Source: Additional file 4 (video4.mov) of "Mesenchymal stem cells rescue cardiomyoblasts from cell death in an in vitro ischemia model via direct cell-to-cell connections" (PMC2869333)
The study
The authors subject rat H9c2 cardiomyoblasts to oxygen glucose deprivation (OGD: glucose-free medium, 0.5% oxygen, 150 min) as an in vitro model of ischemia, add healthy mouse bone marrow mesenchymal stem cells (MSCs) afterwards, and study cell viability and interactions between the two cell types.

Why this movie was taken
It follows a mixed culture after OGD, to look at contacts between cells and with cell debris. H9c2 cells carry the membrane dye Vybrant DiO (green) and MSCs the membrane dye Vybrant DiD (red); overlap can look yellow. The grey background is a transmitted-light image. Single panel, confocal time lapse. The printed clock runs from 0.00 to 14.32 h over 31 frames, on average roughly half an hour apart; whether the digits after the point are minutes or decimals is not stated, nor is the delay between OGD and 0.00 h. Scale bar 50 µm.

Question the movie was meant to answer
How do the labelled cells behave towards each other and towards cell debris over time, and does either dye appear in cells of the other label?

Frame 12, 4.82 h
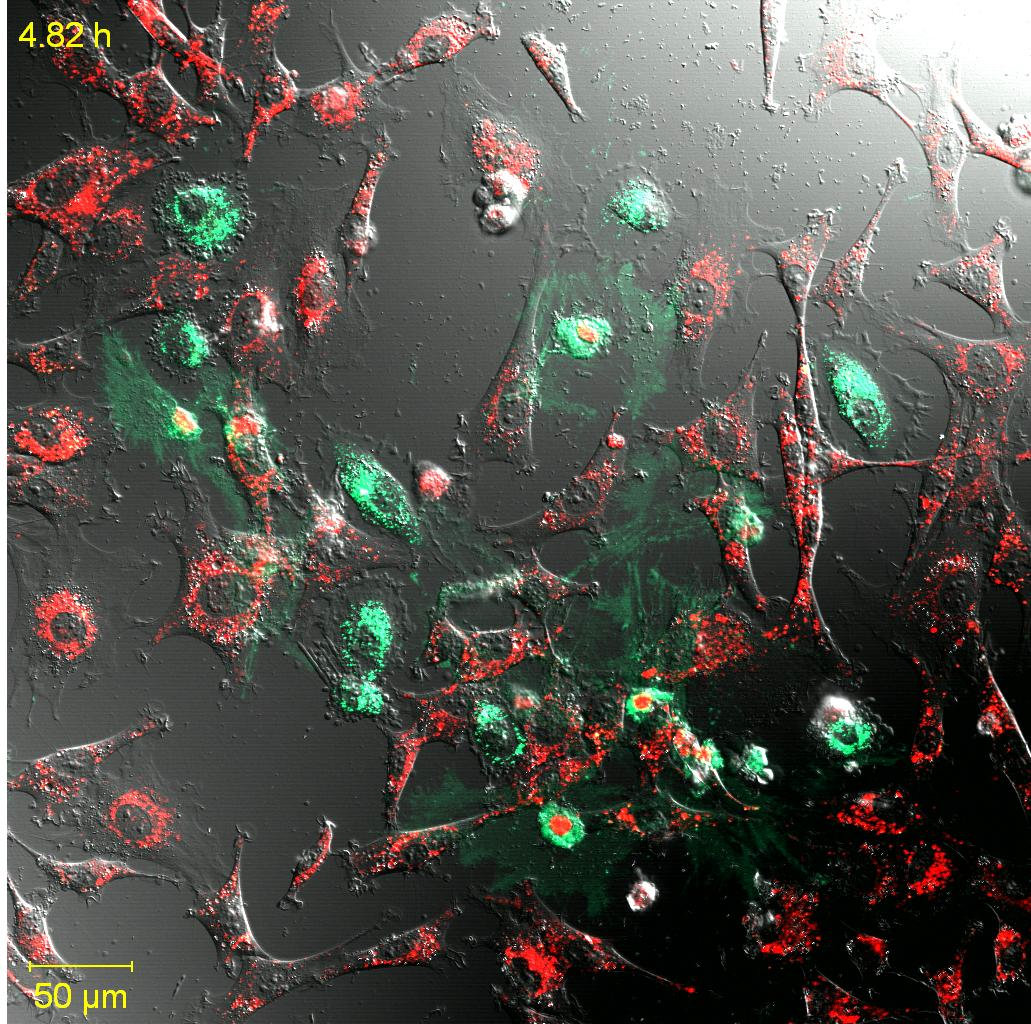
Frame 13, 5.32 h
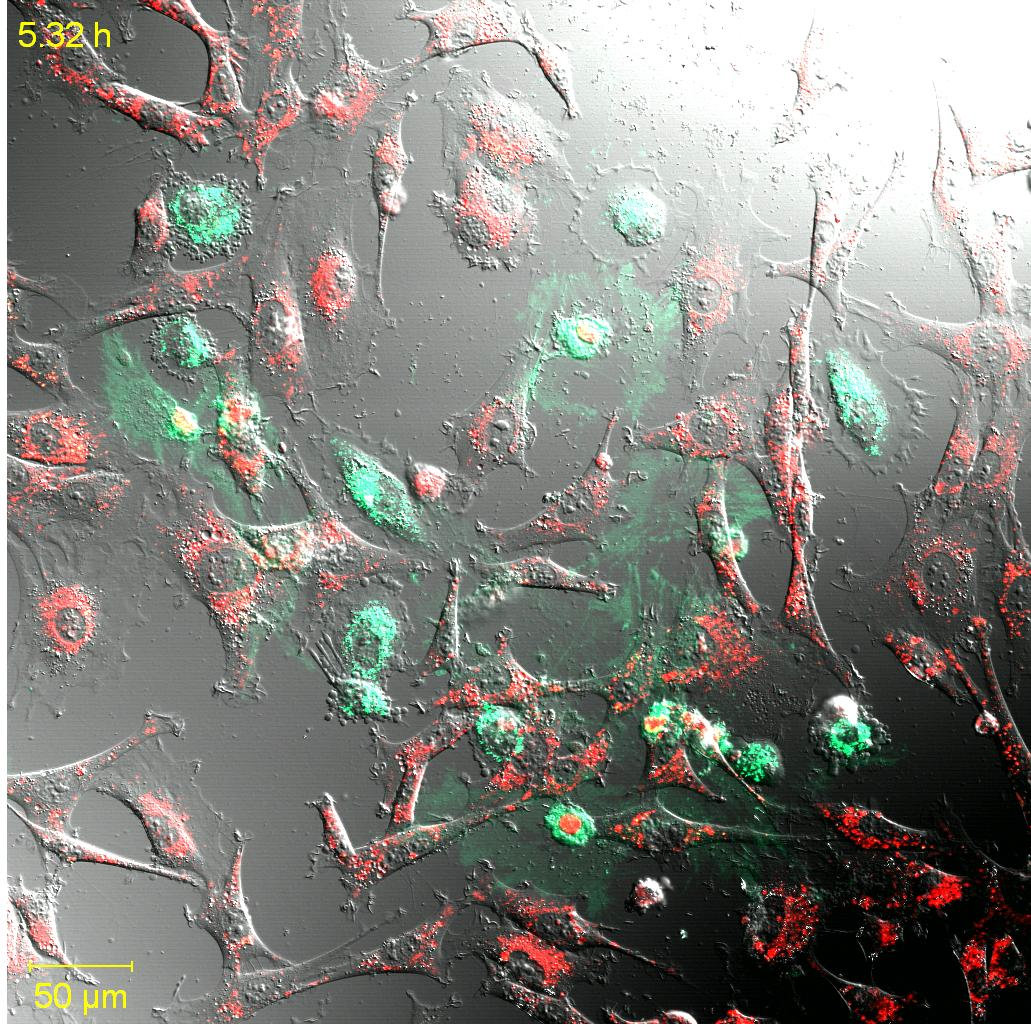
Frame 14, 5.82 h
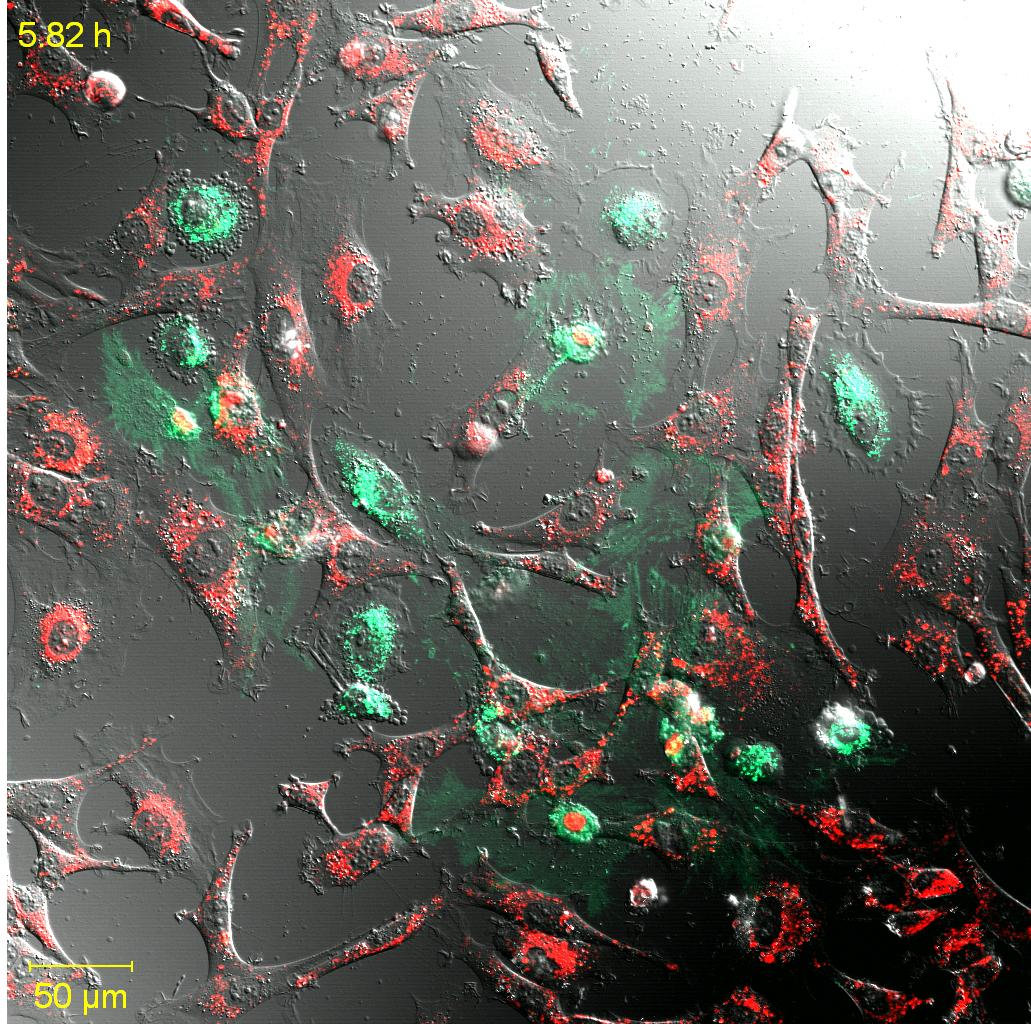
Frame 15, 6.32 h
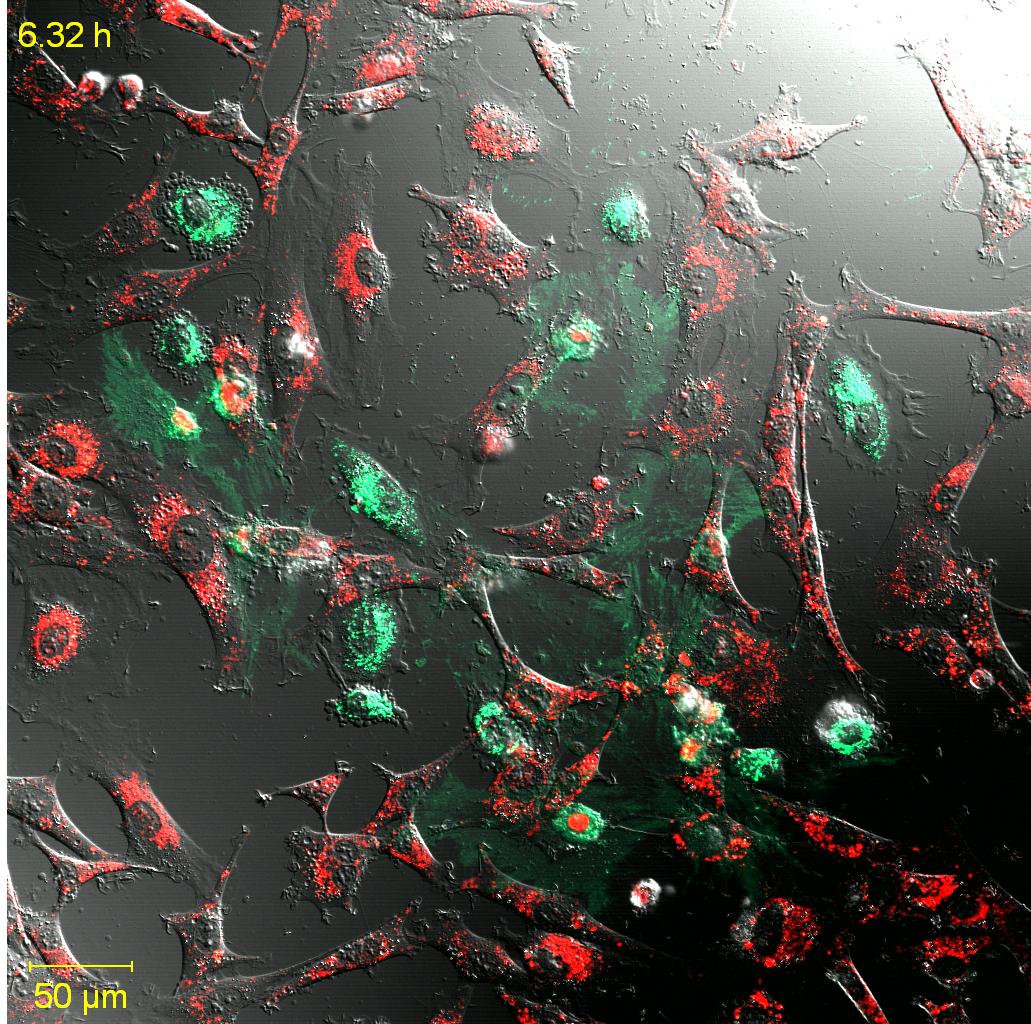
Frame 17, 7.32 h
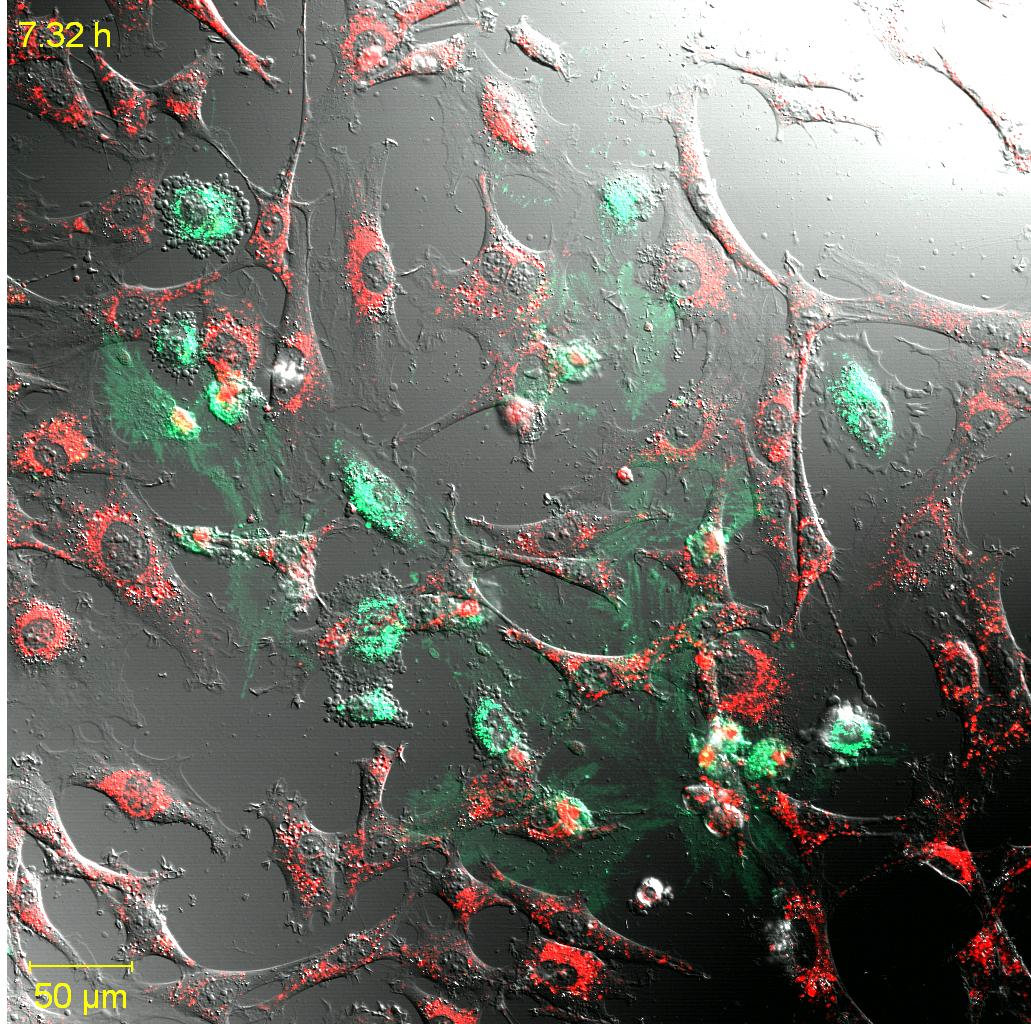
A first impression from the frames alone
A dying H9c2 cell gains lasting red-channel signal only after it collapses and is pressed against MSCs. Seen: this cell has granular DiO and no evident red-channel signal before collapsing at 4.82 h. A red-channel patch appears at its edge around 6.82-7.32 h. By 10.82 h it covers about half the body, and it persists to the end while the DiO looks weaker. Intact H9c2 cells touched by MSCs show no such gain. Inference: lost membrane integrity may let the body take up DiD from MSC fragments or medium, or MSC membrane may wrap it. Either way, apparent dye exchange would depend on whether the recipient is dead, which would confound transfer counts.

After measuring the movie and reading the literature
A collapsed heart cell gains stem-cell dye
In one oxygen-starved heart-line cell, red stem-cell colour appeared after the cell rounded up and then stayed on about half of it, but the movie cannot tell whether the dead body took up dye, carried a stem-cell fragment or was being covered or swallowed by a stem cell.

First, what cannot be decided: no z-stack, death marker or dye control exists for this movie, so neither death of the cell nor the route of the red signal can be shown.

What is seen is real. One green H9c2 cell in the lower clump sits still among its blebs without red for twelve frames. It collapses at 4.82 h and becomes a smooth sphere. A pink spot is visible at its edge from 5.32 h, earlier than the reader said. At 6.82-7.32 h a patch covers 3-14% of the body, almost unconnected to other red in that plane. Between 8.32 and 9.32 h it rises from 20% to 53% and stays near half to the end, while green falls below half; neighbouring cell A keeps its green to 12.82 h. This is not chance crowding later on: from 9.32 h the body is redder than about 98-99% of random windows, with only 5-24% red around it. Before 8.32 h its red amount is not unusual.

The cause is open. The jump coincides with continuity to MSC red, and the later red is nearly as granular as MSC cytoplasm, which favours an MSC covering or engulfing the body. Another old green body is met by an MSC and moves with it. But little red lies around the target, no MSC nucleus was identified there, and a test for the blurring of green that I saw by eye came out against it. Uptake by a leaky body, or a stuck fragment, remains nearly as likely. Eight green remnants already have red cores in frame 1; five have no connected red outside. They were selected for being red and their history is unseen.

Does death decide dye gain? The counts are 1 of 1 target, 0 of 7 attached cells with lasting gain, and 0 of 1 for a second collapse followed for only two frames. Two attached cells show brief red, one ends at 7%, and several are blebbed. That contrast is suggestive for this one cell only. The other movies cannot test it.

The paper discusses membrane-dye drift by contact, but cites this movie to say that phagocytosis was not seen and cells touching debris picked up no dye. None of its six figures addresses collapsed recipients. Nearest in print is two-way DiD transfer between MSCs and HL-1 cardiac cells; only the timing in a collapsed recipient is left as new. The finding is mainly a caution about counting double-labelled remnants.

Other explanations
A. The collapsed body takes up DiD (about 25%). For: body-confined persistent red; patch before cover. In frame 1, 8 green remnants have red cores; 5 of 8 have no connected red outside and 3 of 8 have under 1% red around them. Against: those 8 were chosen because they were red, their contact history is unseen, and collapsed cell A shows no gain in two frames. No permeability marker.
B. A stuck MSC fragment or debris (about 15%). For: MSC tail beside the cell in frame 13, spot shifts side. Against: cannot be followed continuously at half-hour steps.
C. Red that is not DiD: autofluorescence or an unstated dead-cell stain (about 10%). For: nucleus-like cores; the paper uses ethidium homodimer at endpoint. Against: not stated for this movie, and late red is granular.
D. DiO bleed-through (<3%): other DiO cells lack it and red rises as DiO falls.
E. Fusion (<3%): S3 fusion joins two spread nucleated cells.

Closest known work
Nearest: PMC4175751 (opened at passages): DiD moves both ways between mouse MSCs and HL-1 cardiac cells by 20 h, little fusion. Same: dye class and cell pairing. Different: flow cytometry, no OGD, no passage found on dead recipients. Left as new: the timing in one collapsed recipient, cause unknown.
PMC2869333 (source, opened): contact dye transfer discussed; debris transfer denied.
PMC3305345 (opened at passages): two-way DiL transfer with MSCs over 7 days; not death-linked.
PMC10353338 (opened at passages): DiI transfer and retention in dead cells confound counts; dead donors rather than recipients.
PMC9537123 (opened at passages): over 90% of human MSCs phagocytosed apoptotic fragments by 5 h; fragments, not a whole collapsed cell.
PMC5699187 (abstract only): lipophilic dyes confound uptake studies.

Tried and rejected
Linear unmixing gave false red where DiO was bright; replaced by colour-difference thresholds. First comparison positions were wrong and discarded; corrected in a check. My earlier statement that DiO became blurred is withdrawn: the sharpness test did not support it. My earlier 70% for overlay is lowered because red is confined to the body with little in the ring. Smooth old cores as proof of nuclear stain: rejected because of saturation. 'Intact' for comparison cells: rejected, since several are blebbed and viability is unmarked. Separate green and red centroids usually differ by about 4-20 px in frames 20-31, with noisy green and an imposed 30 px window, so they do not show that both dyes share one body.

